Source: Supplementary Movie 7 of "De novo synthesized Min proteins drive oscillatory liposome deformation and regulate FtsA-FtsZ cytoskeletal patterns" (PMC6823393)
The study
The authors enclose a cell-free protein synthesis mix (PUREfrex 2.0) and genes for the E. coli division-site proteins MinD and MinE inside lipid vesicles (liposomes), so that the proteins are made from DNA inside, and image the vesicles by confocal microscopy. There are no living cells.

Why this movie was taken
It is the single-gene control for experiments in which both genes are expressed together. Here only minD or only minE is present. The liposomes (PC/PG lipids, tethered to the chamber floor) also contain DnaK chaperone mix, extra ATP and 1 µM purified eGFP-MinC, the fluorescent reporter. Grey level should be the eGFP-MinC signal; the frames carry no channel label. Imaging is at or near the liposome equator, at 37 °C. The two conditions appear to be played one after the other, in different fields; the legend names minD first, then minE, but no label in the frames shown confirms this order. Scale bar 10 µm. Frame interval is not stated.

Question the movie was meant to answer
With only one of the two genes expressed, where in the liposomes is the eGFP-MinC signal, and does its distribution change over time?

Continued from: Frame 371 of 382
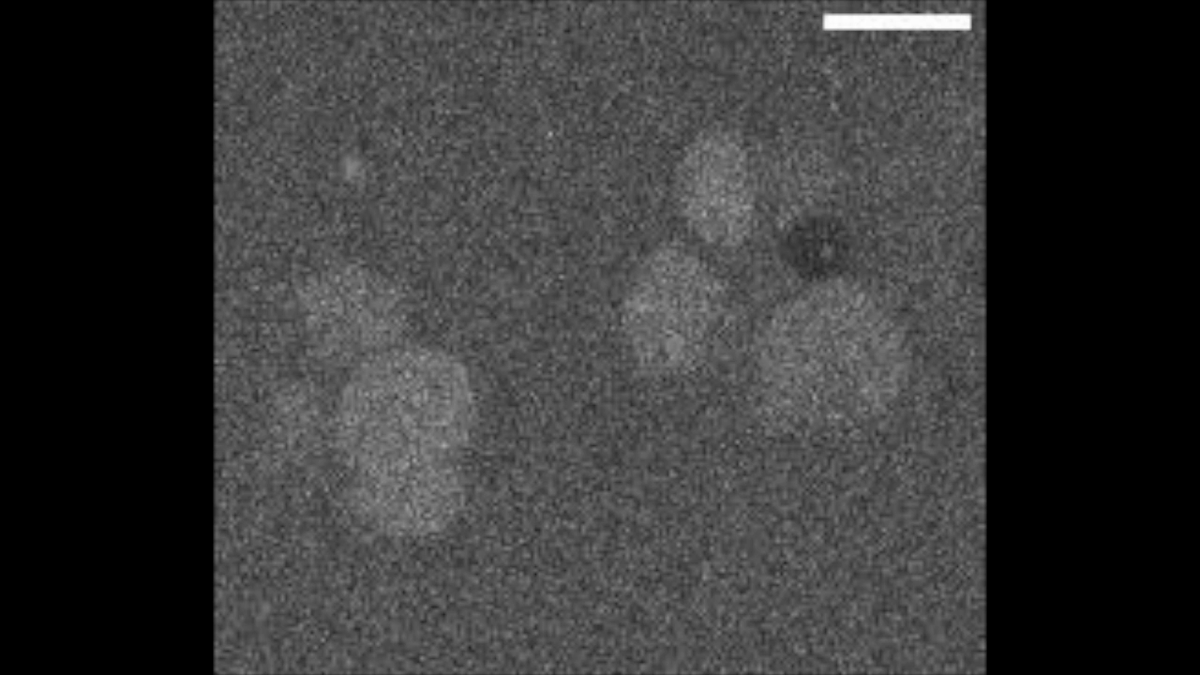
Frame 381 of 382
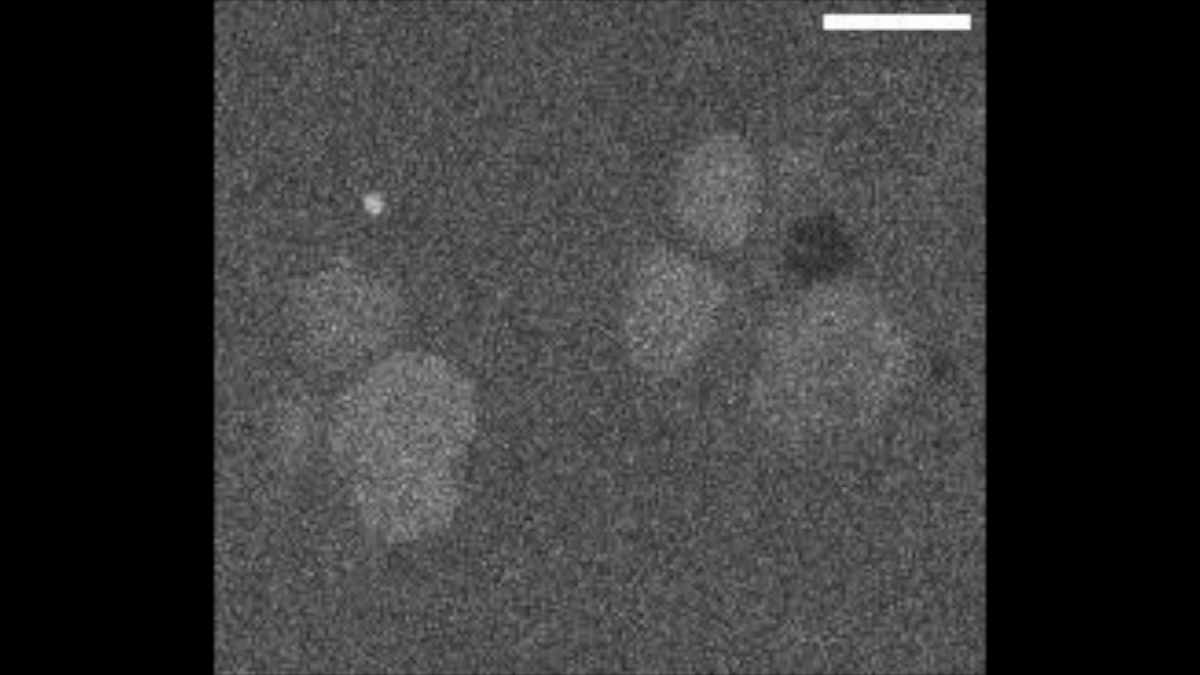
EGFP-MinC ends the movie as it began in the MinE-expressing liposomes: dissolved throughout the lumen, with no bright rim, pole or wave. Across the sampled moments of this half, nothing has recruited it to the membrane, so the minD rims remain best explained by MinD itself. Only three distinct moments are sampled here, and the liposomes merely jostle and change outline slightly.

The particle outside the left-hand cluster, faint at first, becomes bright and compact again and moves slightly toward the cluster. If it is the same one, its earlier fading was movement out of focus rather than dispersal of the aggregate or vesicle.

The spot in the dark vesicle's outline weakens and is no longer clear at the end, so whether it was trapped inside remains unsettled. The vesicle itself still excludes reporter. A small dark spot now appears beside the right-hand liposome, possibly another reporter-poor vesicle drifting into the section.

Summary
The liposomes are cell-free reactors. In E. coli, MinD-ATP binds anionic membrane and recruits MinC, and MinE stimulates ATP hydrolysis to release MinD. Splitting the genes separates recruitment from release. Title cards name each half: MinD (frames 1–48), then MinE (frames 191–240).

In the minD field (frames 49–190), eGFP-MinC lines the membrane of the large liposome and its small neighbour as closed rims, and both lumens are darker than the solution outside. The rims are already present at frame 49, so their assembly is not seen. No pole or wave develops, while luminal puncta rearrange, probably by diffusion. The lumens slowly grow greyer as the rims dim slightly. A third liposome has a weak, broken rim.

In the minE field (frames 241–382), the reporter stays diffuse in most lumens without a visible rim; the liposomes only jostle and change outline. One vesicle stays darker than the solution outside. Unlabelled MinE leaves its synthesis unverified. Real times are unknown because no frame interval is given; each half holds 30 distinct images.

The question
With minD alone, eGFP-MinC sits mainly on the membrane, with depleted lumens and scattered bright puncta (frames 49–190; frames 49 and 179 above). With minE alone, it is diffuse in the lumen without a visible rim (frames 241–382; frames 328 and 381 above). In neither condition does it oscillate, polarize or form a wave. With minE the distribution is stable. With minD it is stable in pattern but drifts: from frame 49 to 189 the small liposome's lumen rises from about 37% to 57% of the exterior brightness on the displayed scale, and the large one's from about 36% to 48%, while their rims dim by about 9% and 5%.

The movie answers the location question clearly for these few liposomes. It answers the time question partly: the interval is unknown, and noise could hide weak or fast changes. It does not show that MinE was made.

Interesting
1. MinC-bright puncta are common in the large minD liposome, sometimes touching its membrane, but sparse in the minE field. MinD might coat small internal vesicles or co-assemble with MinC; MinC-MinD copolymers are known from other work (PMC6771821). In the pulsing two-gene liposome of the same paper's Supplementary Movie 5, luminal puncta are bright while the rim is bright and mostly vanish when the reporter returns to the lumen. They behave like membrane there, which favours small MinD-coated vesicles over inert aggregates. A lipid dye, labelled MinD and a MinC mutant unable to bind MinD would test this.

2. The third minD liposome has a weaker, patchier rim than its neighbours although its lumen is dark. This could mean uneven gene or reporter encapsulation, low expression or tilt; I have low confidence in any one. Z-stacks with a lipid dye and an independent expression reporter, across many liposomes, would test this.

3. The lumens of both main minD liposomes brighten steadily, mostly before frame 136, while the exterior and the liposome diameters stay nearly constant. Bleaching alone cannot brighten a lumen, and the constant diameters argue against a change of focal height. Slow release of MinC, perhaps from ATP depletion or MinD's own hydrolysis, would explain both the rising lumen and the dimming rim; leakage of reporter from outside could also raise the lumen. The dark minE vesicle shows no such rise, which weighs against general leakage, but it is one vesicle in another field. In Supplementary Movie 5 the pulsing liposome's rim peaks also weaken while its lumen minimum rises. Bleaching only the exterior reporter, and adding ATP regeneration, would distinguish these.

